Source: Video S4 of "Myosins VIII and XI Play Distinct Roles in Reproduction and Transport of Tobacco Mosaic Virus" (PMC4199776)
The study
The authors transiently express tails of individual class VIII and class XI myosins in Nicotiana benthamiana leaves by agroinfiltration. The tails have the dimerization and cargo-binding domains but lack the motor head, and are used as dominant negative inhibitors. The authors test what this does to the virus, its proteins and the endoplasmic reticulum (ER).

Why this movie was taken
It is one of a set of live recordings of the ER in leaves expressing different myosin tails or free RFP as control. Here the expressed tail is that of myosin XI-F. The plants are the transgenic line 16c, which stably expresses the ER marker GFP:HDEL, so green shows the ER. Leaf epidermal cells were imaged on a confocal microscope. Single panel, 20 frames; the printed clock runs from 0.00 to 29.32 s, about 1.5 s per frame. Scale bar 5 µm. The exact time after infiltration is not stated for the movie.

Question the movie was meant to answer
What do the structure and movement of the ER look like over about half a minute in a cell expressing the myosin XI-F tail?

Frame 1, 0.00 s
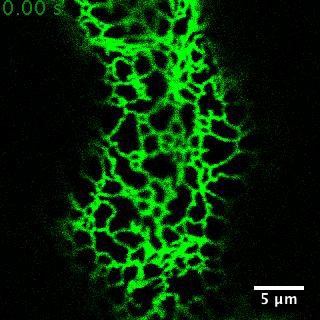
The cortical ER of a leaf epidermal cell lies in the thin cytoplasm between plasma membrane and vacuole, and GFP:HDEL, retained in the ER lumen, outlines its tubules and flattened cisternae. In plant cells generally, tubules meet at three-way junctions and enclose polygons that keep changing as tubules grow, slide, fuse and retract. Class XI myosins walking on actin supply much of the force for this and for streaming, while other proteins curve and fuse the membranes.

The XI-F tail expressed here can dimerize and bind cargo but cannot walk, so it could occupy XI-F's cargo sites or pair with intact XI-F into crippled motors. The experiment asks whether the ER loses its form or its motion as a result; the tail itself is not visible in this channel.

At the start the ER is a continuous, well-branched network. Tubules enclose polygons from under 1 µm to about 4 µm across, and brighter, denser stretches are probably small cisternae or crowded tubules. The ER has not collapsed into large aggregates or broad sheets. Tubules fading at the margins probably follow the cortex out of the focal plane. One frame cannot show whether this mesh is remodelling or stalled.

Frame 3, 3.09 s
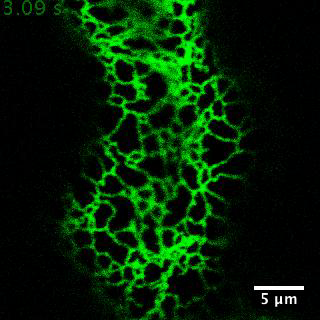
The ER is remodelling in some places and holding still in others, so the XI-F tail has not frozen this network. In the upper cortex, dense membrane spreads obliquely within 3 s over a spot where a rounded polygon about 2 µm wide had been open, and the neighbouring polygon shrinks. Along the nearby flank, tubules rearrange to split one irregular polygon into smaller ones, while lower down a narrow slit widens into a larger mesh.

Meanwhile the large triangular polygon, the node with radiating tubules and the wide meshes at the opposite edge barely change. That rules out simple drift of the cell. In other plant cells, ER–plasma membrane contact sites pin such points, and these may be anchored that way.

The moving domains are probably pulled along actin by myosins that escaped inhibition, or dragged by streaming. The whole network dims by about a fifth in a single step by 1.54 s and is level again at 3.09 s, which points to the recording rather than to ER loss or gradual bleaching.

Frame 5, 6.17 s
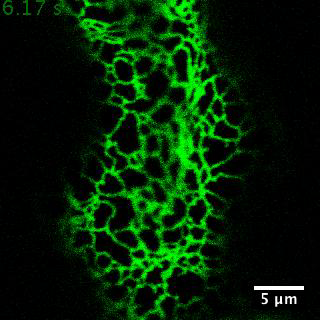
The ER is gathering into a dense longitudinal strand along one side of the cell, probably membrane drawn along an actin bundle. The oblique dense patch clears by 4.63 s as bright membrane lines up lengthwise. By 6.17 s the strand's upper part has resolved into closely spaced parallel tubules beside an elongated polygon, while dense membrane further down covers the site of a rounded polygon. The patch therefore looks like a transient domain rather than a lasting conversion of tubules to sheet.

The dense regions reorganize over several micrometres within 1.5–3 s, which favours active transport or streaming over slow local tubule growth. At this frame interval, single domains cannot be followed well enough to give a speed. Intact XI-F, other class XI myosins or cytoplasmic drag could all supply the force.

The triangular polygon, the curved tubule lower on the opposite flank and the radial tubules at the margin hold their places, so motion stays confined to lanes within an otherwise steadier mesh.

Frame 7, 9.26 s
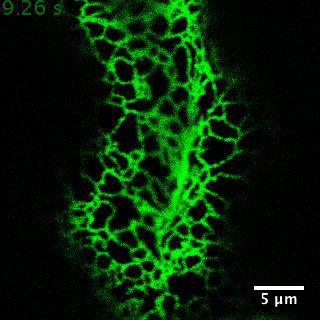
The ER strand is extending lengthwise down the cell, which supports membrane being carried along an actin track. Its dense lower end broadens into a diffuse patch by 7.72 s. By 9.26 s it has narrowed into a strand whose front lies roughly 5 µm beyond where it was at 6.17 s, replacing a curved polygon, with near-parallel tubules at its lower end. The densest part itself moves about 3 µm in those 3 s, or about 1 µm/s; the faster front is only apparent, since part of the strand may have come into focus. Both fit the maximum of 1–2 µm/s reported for ER movement by image correlation in other plant cells (PMC6395764). XI-F tail expression evidently leaves enough force for this, whichever motors supply it.

Elsewhere, bunched tubules at the upper flank opposite the strand separate into open polygons, so bundling there is reversible. Beside the persistent curved tubule, new cross-links cut small meshes from the upper end of a long polygon, probably through tubule sliding or growth and fusion. The triangular polygon and marginal radial tubules still hold, consistent with anchoring.

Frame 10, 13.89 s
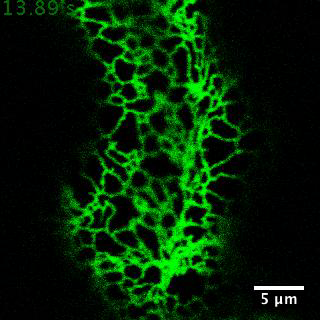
The ER strand is disassembling along its middle while its dense membrane travels on to the lower end, so this too was a passing arrangement. The diffuse dense part shifts almost 4 µm down the cell through 12.34 s, and by 13.89 s the densest spot lies about 7 µm below its position at 9.26 s, roughly 1.5 µm/s. Its former path has by then opened into separate tubules and rounded meshes, and bright, tightly packed ER sits beside the large open polygon below. Membrane was probably carried along actin and piled up where the track ends or the ER is anchored, although local condensation could contribute, since some bright ER was already there. A compact bright node also forms higher on the same flank.

On the opposite lower flank, a dense patch appears at 12.34 s and loosens into small meshes within one frame. Beside the curved tubule, a short projection precedes a tubule dividing the small polygon, consistent with tubule growth and fusion.

The triangular polygon and marginal tubules still hold, so with the XI-F tail expressed the network keeps both its mobile lanes and its steady points. A partial slowing would not show in one cell viewed alone.

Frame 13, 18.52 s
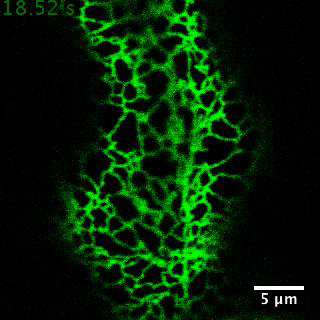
The ER is breaking up the membrane pile-up that formed at the strand's lower end, while straight lanes take shape through it. The dense membrane first compacts at 15.43 s, then by 16.97 s opens into sub-micrometre meshes, as a perforating cisterna or separating tubules would. By 18.52 s only a smaller bright knot remains.

Lengthwise ER aligns into a narrow strand that runs through this knot and about 4 µm beyond it. This weakens my suggestion that the track ended there. Tubules also line up crosswise over the lower cell from 15.43 s, meeting the strand at the knot, so membrane probably collected where two actin tracks cross, though actin is not labelled.

The compact node higher on that flank has dispersed too. On the opposite flank, the long-lived curved tubule gives way to small, rearranged meshes, so it was only temporarily stable. The triangular polygon and marginal tubules largely persist, so remodelling with the XI-F tail present remains brisk but local.

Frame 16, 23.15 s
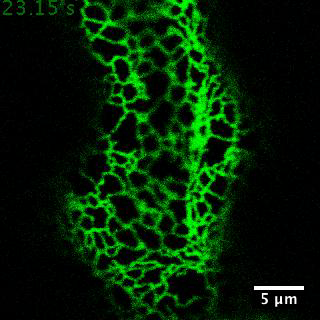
The ER is condensing at a new site up the flank while the lower end of the strand comes apart; nothing shows that the same membrane moved from one to the other. By 20.06 s the narrow extension beyond the knot has gone, leaving a polygon about 3 µm wide that reaches roughly 4 µm by 23.15 s. The wavy tubule along its lower edge now seems to end freely, perhaps retracting or leaving focus. The crosswise tubules outlast the knot but spread into elongated meshes, so their alignment does not depend on the pile-up.

Mid-flank, membrane thickens from 20.06 s and by 23.15 s forms a column about 5 µm long where small polygons had been, probably gathered along actin by remaining myosin activity or streaming.

The margin beyond the radial tubules no longer looks fixed. At 20.06 s a diffuse band of ER more than 10 µm long appears along it, and by 21.60 s this has sharpened into a lengthwise tubule linking the outer ends of the radial tubules. By 23.15 s a dense patch replaces one long radial tubule. ER may be streaming into the margin from deeper cytoplasm, or a focus shift may have brought it into view. The triangular polygon still holds, so with the XI-F tail present stability is local and, at the margin, temporary.

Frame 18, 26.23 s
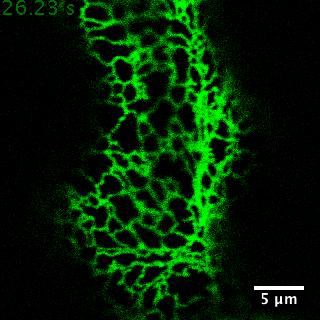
The ER is bundling again along the same flank, but about 2 µm further out than the strand of 9–12 s, so membrane has either joined a neighbouring track or been carried outward with a shifting one. The mid-flank column loosens by 24.69 s while dense ER appears lower. By 26.23 s a strand about 8 µm long has replaced much of the ladder of small polygons there. Membrane may have been carried down the flank, but existing parallel tubules may also have been drawn together, and the gap between the dense patches at 24.69 s makes a transport speed unsafe.

The crosswise tubules straighten and draw close together again, so that alignment is reversible too. At their far end, tubules dividing several small meshes disappear, leaving one larger polygon.

At the margin, the dense patch that had replaced the radial tubule opens into a chain of small meshes over two frames, while another builds higher up over two open polygons. The triangular polygon keeps its apex and two long sides, but the tubules at its base are rearranging and a short spur now projects into it. With the XI-F tail present, fast bundling thus continues beside structures that last, probably at anchored points.

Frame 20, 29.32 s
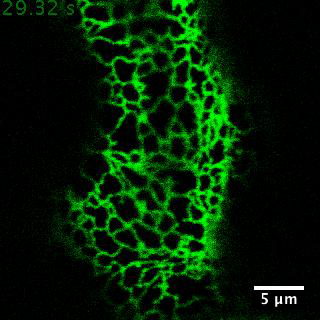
The ER strand has come apart within one frame, again returning membrane from a bundle to an open network. By 27.77 s its middle has opened into small polygons, leaving dense patches above and below. By 29.32 s a ladder of rounded meshes occupies most of its path, with dense ER confined mainly to the outer edge and a diffuse patch lower down. Membrane was probably carried outward and down the flank by streaming or remaining myosin activity, although curvature out of focus could add to the shift.

Nearby, a new cross-tubule divides an elongated polygon, consistent with growth or sliding followed by fusion. Tubules also gather crosswise below the triangular polygon, while the lower crosswise lane partly loosens. The triangle's apex and two long sides have held throughout, probably through anchoring, while its base has been rebuilt.

Over 29 s, this cell keeps a tubular, connected ER that remodels quickly in lanes beside steadier points. The companion cell expressing free RFP rearranges its ER about as fast, whereas the cells expressing XI-2 or XI-K tails barely change theirs. The XI-F tail therefore causes no arrest or collapse like theirs here; a mild slowing would need more cells.

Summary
The ER in this leaf epidermal cell is a connected network of tubules and small cisternae. In plant cells generally, actin and class XI myosins move such networks, while other proteins fuse membranes and contact sites pin them. GFP:HDEL in the lumen shows membrane repeatedly gathering and dispersing along one flank. Oblique dense ER at 3.09 s gives way to a lengthwise strand by 6.17 s. From then to 15.43 s a dense domain travels roughly 10 µm down the cell, at about 1.2 µm/s, piles up at 13.89–15.43 s and opens into fine meshes by 16.97 s. A new column forms mid-flank by 23.15 s, a strand about 8 µm long by 26.23 s, about 2 µm further out than the first, and an open ladder of meshes by 29.32 s. Crosswise tubules also bundle and loosen. Elsewhere tubules divide or merge polygons, while the apex and long sides of a large triangular polygon hold throughout. Marginal radial tubules hold for about 20 s, then are rearranged as ER appears along the margin. Actin, residual motors or streaming probably drive the mobile lanes.

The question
The movie answers the descriptive question clearly for this one cell. The ER stays tubular, branched and connected, without lasting aggregates or broad sheets (0.00 and 29.32 s). It remains mobile: dense domains rearrange over micrometres within 1.5–3 s (3.09–9.26 s, 13.89–16.97 s, 26.23–29.32 s), beside steadier areas. The companion movies put this in context. After about 15 s the correlation of the ER pattern with itself (1 means unchanged) falls to about 0.5 here and 0.4 in the free RFP cell, but stays near 0.96 with the XI-2 tail and 0.90 with the XI-K tail, whose dense, perforated patches barely move. The XI-F tail cell therefore behaves like the control, without the near-arrest seen with the other tails. With one cell each and different frame intervals, a mild slowing or change in mesh size cannot be excluded. The tail is not visible, so its level in this cell is unknown, and a weakly expressing cell could look the same. In other work, XI-F tails also slowed spread of another virus less than XI-K tails did (PMC3203191), and a short XI-F tail fragment labelled plastids, Golgi, peroxisomes and nuclear envelope (PMC3807578), so the cortical ER may not be its main cargo.

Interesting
1. A dense ER domain travels roughly 10 µm down one flank (6.17–15.43 s) at about 1.2 µm/s. This resembles the boluses of ER that move along strands in untreated plant cells, and fits the 1–2 µm/s maximum from image correlation (PMC6395764). A second bundle forms about 2 µm further out (26.23 s), so either the actin track moved or a neighbouring one took over. I am fairly confident of the travel and the offset, less of the cause. Test: image ER with an actin marker, then add latrunculin B.

2. The triangular polygon keeps its apex and long sides for 29 s within a few micrometres of fast remodelling, while its base is rebuilt in the last third. Its lasting corners may sit at ER–plasma membrane contacts, which stabilize the polygonal network in other leaf cells (PMC5100027). I am confident it persists, but anchoring is a guess. Test: co-image VAP27, NET3C or SYT1, and ask whether the corners persist after actin is depolymerized.

3. The radial tubules at the margin hold until a diffuse band of ER appears beyond them at 20.06 s; dense ER then occupies that edge, most broadly at 29.32 s. A streaming lane may have shifted outward and displaced weakly held tubules. My confidence is low, because a focus change could mimic this. Test: fast z-stacks with a plasma membrane marker and tracked organelles, in tail and control cells.

